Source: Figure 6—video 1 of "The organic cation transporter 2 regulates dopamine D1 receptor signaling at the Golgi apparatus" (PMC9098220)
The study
The authors ask where inside cells the dopamine D1 receptor (D1DR) is active and signals through cAMP and protein kinase A (PKA), using live confocal imaging of fluorescent biosensors.

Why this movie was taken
Living HEK293T knock-in cells, with the native PKA catalytic subunit tagged with GFP, express Snap-tagged D1DR and were incubated in the dark for 10 min with 1 µM NPEC-caged dopamine, a membrane-permeant form that releases dopamine on blue light (10 s exposure). Three panels show the same field: left, D1DR (red here, 'magenta' in the caption); middle, Nb6B9-mApple (orange), a nanobody that binds D1DR in its active conformation; right, PKAcat-GFP (cyan), the catalytic subunit, which separates from its regulatory subunit when cAMP binds. The printed clock runs from -60 to 540 s, about 20 s per distinct image; 0 is presumably the light exposure, but this is not stated. Scale bar probably 10 µm (from the matching figure).

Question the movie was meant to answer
Does the distribution of the nanobody or of PKAcat change after dopamine is uncaged, and if so where and when?

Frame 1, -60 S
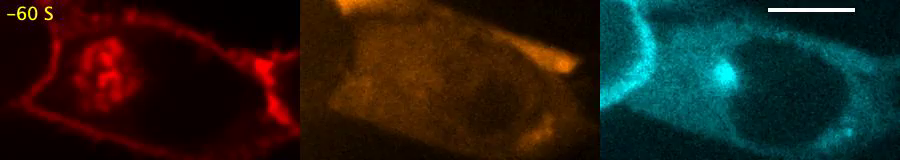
This cell carries two pools of D1DR, one along the plasma membrane and one in a convoluted cluster beside the nucleus, which is probably the Golgi by its shape and position, though no Golgi marker is shown. Dopamine-bound D1DR normally activates Gs, adenylyl cyclase then makes cAMP, and cAMP binding to the PKA regulatory subunits frees the catalytic subunit to diffuse and phosphorylate its targets. Dopamine itself crosses membranes poorly, so the caged form, which can enter the cell, lets light release agonist on both sides of the plasma membrane and tests whether the internal receptors can activate and signal locally.

At -60 s the system looks to be at rest. Nb6B9 is spread through the cytosol, and the close-up over the perinuclear region shows no enrichment matching the D1DR cluster, so few receptors there appear to be in the active conformation. PKAcat fills the cytosol, is largely excluded from the nucleus, and is concentrated in a compact spot at the nuclear-facing side of the D1DR cluster. That spot is probably holoenzyme held by anchoring proteins (AKAPs), which in other cells tether PKA at the Golgi and centrosome. If cAMP rises there, PKAcat should leave the spot; if the receptor activates there, Nb6B9 should gather on the cluster.

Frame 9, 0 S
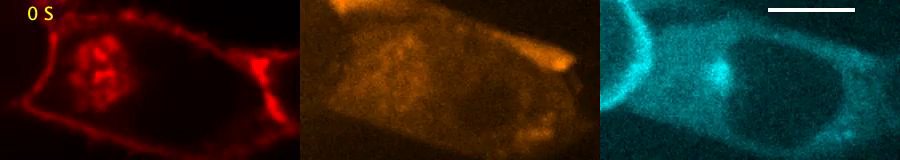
The perinuclear D1DR pool appears to start switching to its active conformation at about 0 s. Nb6B9 now forms a mottled patch beside the nucleus, at the position of the D1DR cluster; it was nearly uniform there at -60 and -40 s, with at most a faint hint at -20 s. The cluster itself keeps its layout and brightness, so Nb6B9 is probably binding receptors already present rather than following newly delivered ones. No matching Nb6B9 rim appears along the plasma membrane. In this image alone the empty background rises in the Nb6B9 and PKAcat panels but not in the D1DR panel, probably stray uncaging light, which supports 0 s as the exposure. Freed dopamine would then be engaging this pool within seconds.

The PKAcat spot persists, slightly weaker than at the start. Part of this is general: between -60 and -40 s the cytosol and the neighbouring cell dim by about 8% as well, as bleaching or slight focal drift would cause. Relative to cytosol the spot's excess is only some 10 to 15% lower by -20 to 0 s, too little, and too early, to credit to D1DR-driven cAMP. The nucleus still largely excludes PKAcat.

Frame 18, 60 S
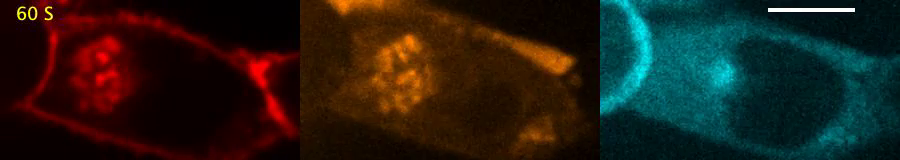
The perinuclear D1DR pool switches strongly to its active conformation between 0 and 20 s. Nb6B9 leaves the cytosol, which dims, and condenses onto convoluted ribbons that match the D1DR cluster. About 70% of the gain seen by 60 s is present at 20 s, so recruitment is slowing but still rising. The D1DR cluster keeps its layout, which supports activation of resident receptors over delivery of endocytosed ones. The abrupt step fits light release near 0 s, and the fainter patch at 0 s may reflect the first freed dopamine.

Along the plasma membrane Nb6B9 gathers only into a faint beaded line on part of one long edge, where it was flat before light. Elsewhere no rim forms. Surface receptors may still be active, since the internal pool could be taking up most of the limited nanobody.

PKAcat holds its juxtanuclear spot at 20 and 40 s, then the spot's excess over the cytosol drops by about a quarter at 60 s, below every earlier image, while the cytosol stays the same. This is the change that release of catalytic subunit would produce, some 40 s after receptor activation, though one image cannot yet show that it lasts. The nucleus still largely excludes PKAcat.

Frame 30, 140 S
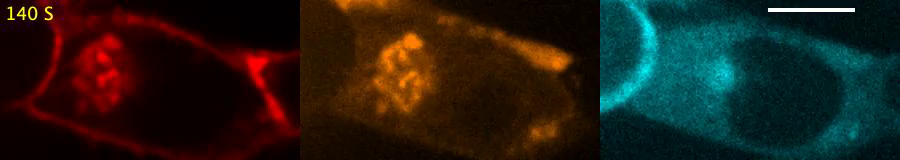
The perinuclear D1DR pool stays in its active conformation and keeps recruiting Nb6B9 more slowly: the gain on the D1DR ribbons grows by roughly a quarter from 60 to 140 s, with only small rearrangements. Slow recruitment may reflect remaining receptors binding agonist, or nanobody still arriving from the rest of the cell. The beaded Nb6B9 line along part of one long edge becomes clearer by 100 to 140 s, on the D1DR line. It may mark some surface activation, although D1DR also thickens there by about a fifth, and the rest of the plasma membrane still lacks a rim. A granular Nb6B9 patch at the far end of the cell becomes more compact, but has no clear D1DR counterpart, so it is not good evidence of receptor activation.

PKAcat does not return to its earlier concentration in the juxtanuclear spot. The lower level reached at 60 s holds through 120 s and slips further at 140 s, to about a third below its excess at 20 to 40 s. Cytosolic PKAcat is unchanged and the nuclear outline stays sharp, so bleaching of the whole pool or loss of focus across the cell explains this poorly. Partial cAMP-driven release is a plausible cause, but movement of this small structure out of the optical section is another. The nucleus still largely excludes PKAcat. In the neighbouring cell, the PKAcat-rich cytosol around the nucleus shifts slightly, consistent with cell movement rather than signalling.

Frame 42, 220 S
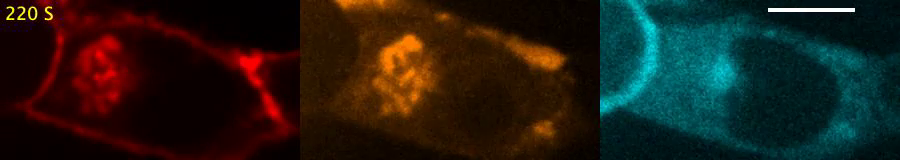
The perinuclear D1DR pool remains active, and Nb6B9 on its ribbons is now nearly level from 140 to 220 s, with only small rearrangements, as expected if freed dopamine is still present there and the receptors have not visibly desensitised or dispersed. Nb6B9 over the nucleus has meanwhile sunk to about half its level before light, a slower and deeper fall than in the cytosol. Nanobody in the nucleus is probably leaking out through nuclear pores to replace what the receptors captured, which would feed the late recruitment.

At the cell's far end, the D1DR-rich contact with its neighbour bends and shifts slightly inward, probably ordinary membrane movement. Although D1DR is dense there, Nb6B9 does not trace the contact; the bright Nb6B9 wedge on the adjoining long edge is broader than the D1DR line and does not follow it. Some contact receptor may belong to the neighbour, so this cannot exclude surface activation.

PKAcat remains concentrated in its juxtanuclear spot, but the spot is fainter and broader, and its excess over the cytosol stays about a third below that at 20 to 40 s, lowest at 180 to 200 s. The loss is therefore sustained, as partial release would predict. The spot is so small beside the cytosol that its lost PKAcat would brighten the cytosol by only a percent or two, too little to see. Most of the spot remains, so much PKA there is still anchored or recaptured, and the nucleus still largely excludes PKAcat.

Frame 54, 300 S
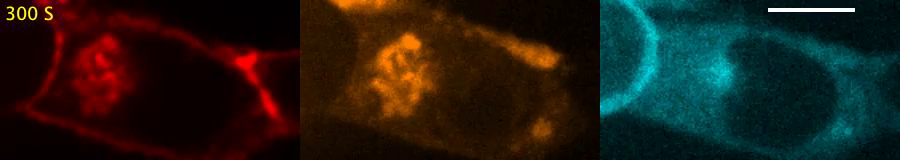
The perinuclear D1DR pool is still active five minutes after the presumed uncaging. Nb6B9 stays on the D1DR ribbons, which rearrange only slightly, and the cytosol does not refill with nanobody, so there is no visible sign of dopamine loss or receptor shut-off. Nb6B9 binding can itself stabilise the active conformation, so this persistence may partly reflect the sensor. The beaded Nb6B9 line on the long edge weakens, so any surface activation there is fading or its receptors are moving away. At the far end, the D1DR-rich contact straightens and its junction narrows, probably from membrane movement, and Nb6B9 still does not trace it.

PKAcat regains a little of its juxtanuclear concentration, from 240 to 300 s, but its excess over the cytosol remains about a quarter below that at 20 to 40 s. A balance between release and recapture would look like this: phosphodiesterases could be limiting local cAMP while anchored regulatory subunits take some PKAcat back. The nucleus still largely excludes PKAcat, so whatever left the spot has not visibly built up there.

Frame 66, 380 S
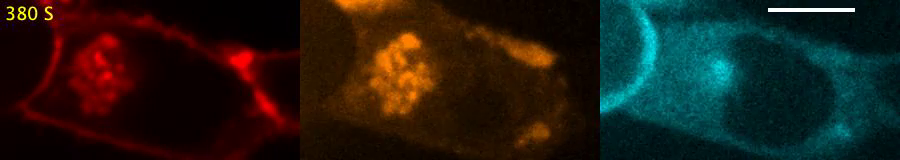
The perinuclear D1DR pool is still active more than six minutes after the presumed uncaging. Nb6B9 stays on the D1DR ribbons, which look slightly more clumped by 380 s, and the cytosol remains depleted of nanobody. Because both markers rearrange together, this is probably ordinary Golgi-like membrane remodelling rather than loss or arrival of active receptor. The D1DR-rich contact with the neighbour shifts slightly, and Nb6B9 still does not trace it.

PKAcat fluctuates in its juxtanuclear spot, weaker at 360 s and more compact at 380 s, but even its best images stay about a fifth below the excess at 20 to 40 s. The partial loss therefore persists without deepening. The nucleus still largely excludes PKAcat. Besides phosphodiesterases and recapture, the sensor itself may limit release: the related nanobody Nb80 binds and blocks β-adrenergic receptors when placed at the Golgi of heart cells (PMC6726460), so Nb6B9 at high occupancy could block some D1DR coupling to Gs. This movie cannot test that.

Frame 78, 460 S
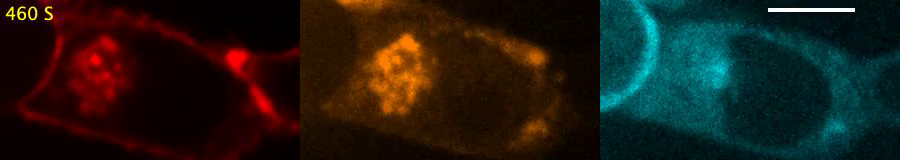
The perinuclear D1DR pool remains active more than seven minutes after the presumed uncaging: Nb6B9 stays on the same convoluted ribbons, with no return to the cytosol. The broad Nb6B9 wedge along one long edge thins and dims, mostly between 420 and 460 s. It lies largely outside the cell's D1DR line and holds PKAcat at an ordinary cytosolic level, so it is probably a process of an adjoining cell that makes more nanobody, and its dimming probably reflects that process thinning or leaving the optical section rather than receptor shut-off. A few faint Nb6B9 beads lie near the far-end contact, too sparse to show surface activation.

At that contact, the D1DR-rich junction rounds up and a small gap opens beside it, as if the two cells' membranes were partly separating there. This is probably adhesion remodelling.

PKAcat keeps fluctuating in its juxtanuclear spot, softest at 440 s and somewhat firmer at 460 s. Its excess over the cytosol averages about 30% below that at 20 to 40 s, so the earlier partial loss neither reverses nor clearly grows. The nucleus still largely excludes PKAcat.

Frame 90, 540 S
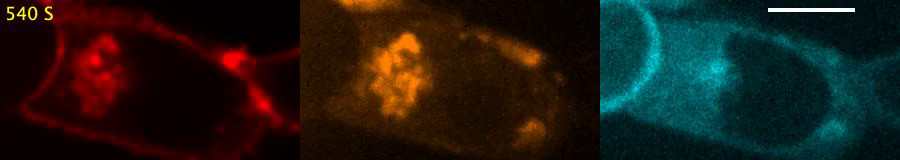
The perinuclear D1DR pool is still active at 540 s: Nb6B9 stays on the D1DR ribbons and the cytosol does not refill, so the recording ends without visible receptor shut-off. The far-end Nb6B9 patch coincides with a modest PKAcat concentration but no clear D1DR structure, so it probably marks a cytoplasm-rich pocket or protein deposit rather than active receptor. The contact with the neighbour flattens and shifts slightly, as expected from membrane movement.

PKAcat forms a small compact core in its juxtanuclear spot at 480 s and 520 s, and is softer at 500 s and 540 s. The core is smaller than the spot before light, and the excess over the cytosol still averages about a third below that at 20 to 40 s. The nucleus still largely excludes PKAcat.

Overall, Nb6B9 redistributed strongly within about 20 s, and the PKAcat spot lost a quarter to a third of its excess, starting at about 60 s and never regained. Partial local release is the reading that fits best, but without a receptor-free or light-only control in this cell, slow movement of the anchoring structure remains possible.

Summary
Dopamine-bound D1DR normally activates Gs; adenylyl cyclase then makes cAMP, which frees PKAcat from its regulatory subunits. Here, D1DR occupies the plasma membrane and a convoluted juxtanuclear cluster, probably Golgi. At -60 s Nb6B9 is diffuse, so few receptors appear active, while PKAcat concentrates in a spot beside the nucleus, probably as anchored holoenzyme. The internal receptors begin recruiting Nb6B9 around 0 s and do so strongly by 20 s; nearly half the final gain is present then and about four fifths by 140 s. The D1DR cluster keeps its layout, so resident receptors probably activated. The cytosol gives up nanobody first and the nuclear area more slowly, falling to about half by 220 s, as expected if nuclear nanobody drains out to the receptors. Nb6B9 stays on the cluster through 540 s, although the sensor may itself prolong the active state.

PKAcat responds later and only partly. Its spot holds at 20 and 40 s, drops at 60 s, and by 140 to 240 s its excess over the cytosol is about a third lower. It then fluctuates, but stays on average a quarter to a third below the 20 to 40 s level to the end. The cytosol hardly changes, and the nucleus largely excludes PKAcat throughout.

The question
For Nb6B9 the answer is clear: it moves from the cytosol to the perinuclear D1DR cluster from about 0 s, strongly by 20 s and more slowly afterwards, and remains there. At the plasma membrane only a beaded line on part of one edge appears, clearest at 100 to 140 s and then fading. In another HEK293 cell from this study, given dopamine in the bath, Nb6B9 does form a surface rim, so the sensor can report surface receptors; here limited nanobody, drawn to the internal pool, could still hide some.

For PKAcat the answer is a probable yes: a sustained partial loss from the juxtanuclear spot, beginning about 40 to 60 s after the presumed exposure. Whole-cell bleaching or defocus fits poorly, because cytosolic PKAcat and the sharpness of the nuclear edge stay nearly constant. Movement of the spot itself in depth is not excluded, a smaller decline preceded light, and this is one cell. Light-only and receptor-free controls, z-stacks and forskolin are needed.

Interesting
1. PKAcat concentrates at the nuclear-facing edge of the D1DR cluster rather than throughout it. The kinase may be anchored at the centrosome or a Golgi subdomain, as the scaffold AKAP450 does in T cells (PMC5837996), so cAMP would need to travel only a short distance. I am fairly sure of the offset, not of the structure. Co-imaging pericentrin and Golgi markers, then disrupting AKAP binding, would test this.

2. The PKAcat spot drops about 40 s after Nb6B9 has clearly gathered, and then only partly. cAMP may need that time to overcome phosphodiesterases and buffering, and Nb6B9 may block some Gs coupling. Whether PKA must come apart to be active is itself debated (PMC11542917 argues that it does), so the loss need not measure activity. My confidence in the order is moderate, in the cause low. A local cAMP sensor and a cell without nanobody would separate these.

3. Nb6B9 forms a far-end patch and a wedge along one edge before uncaging, without clear D1DR counterparts. PKAcat in the wedge is at an ordinary cytosolic level and the wedge lies largely outside the cell's D1DR line, so it is probably a process of an adjoining cell with more nanobody; the far-end patch, where PKAcat is modestly concentrated, may be a cytoplasm-rich pocket or deposit. I am moderately confident that neither is receptor activation. Free mApple, a non-binding nanobody and z-stacks would test it.

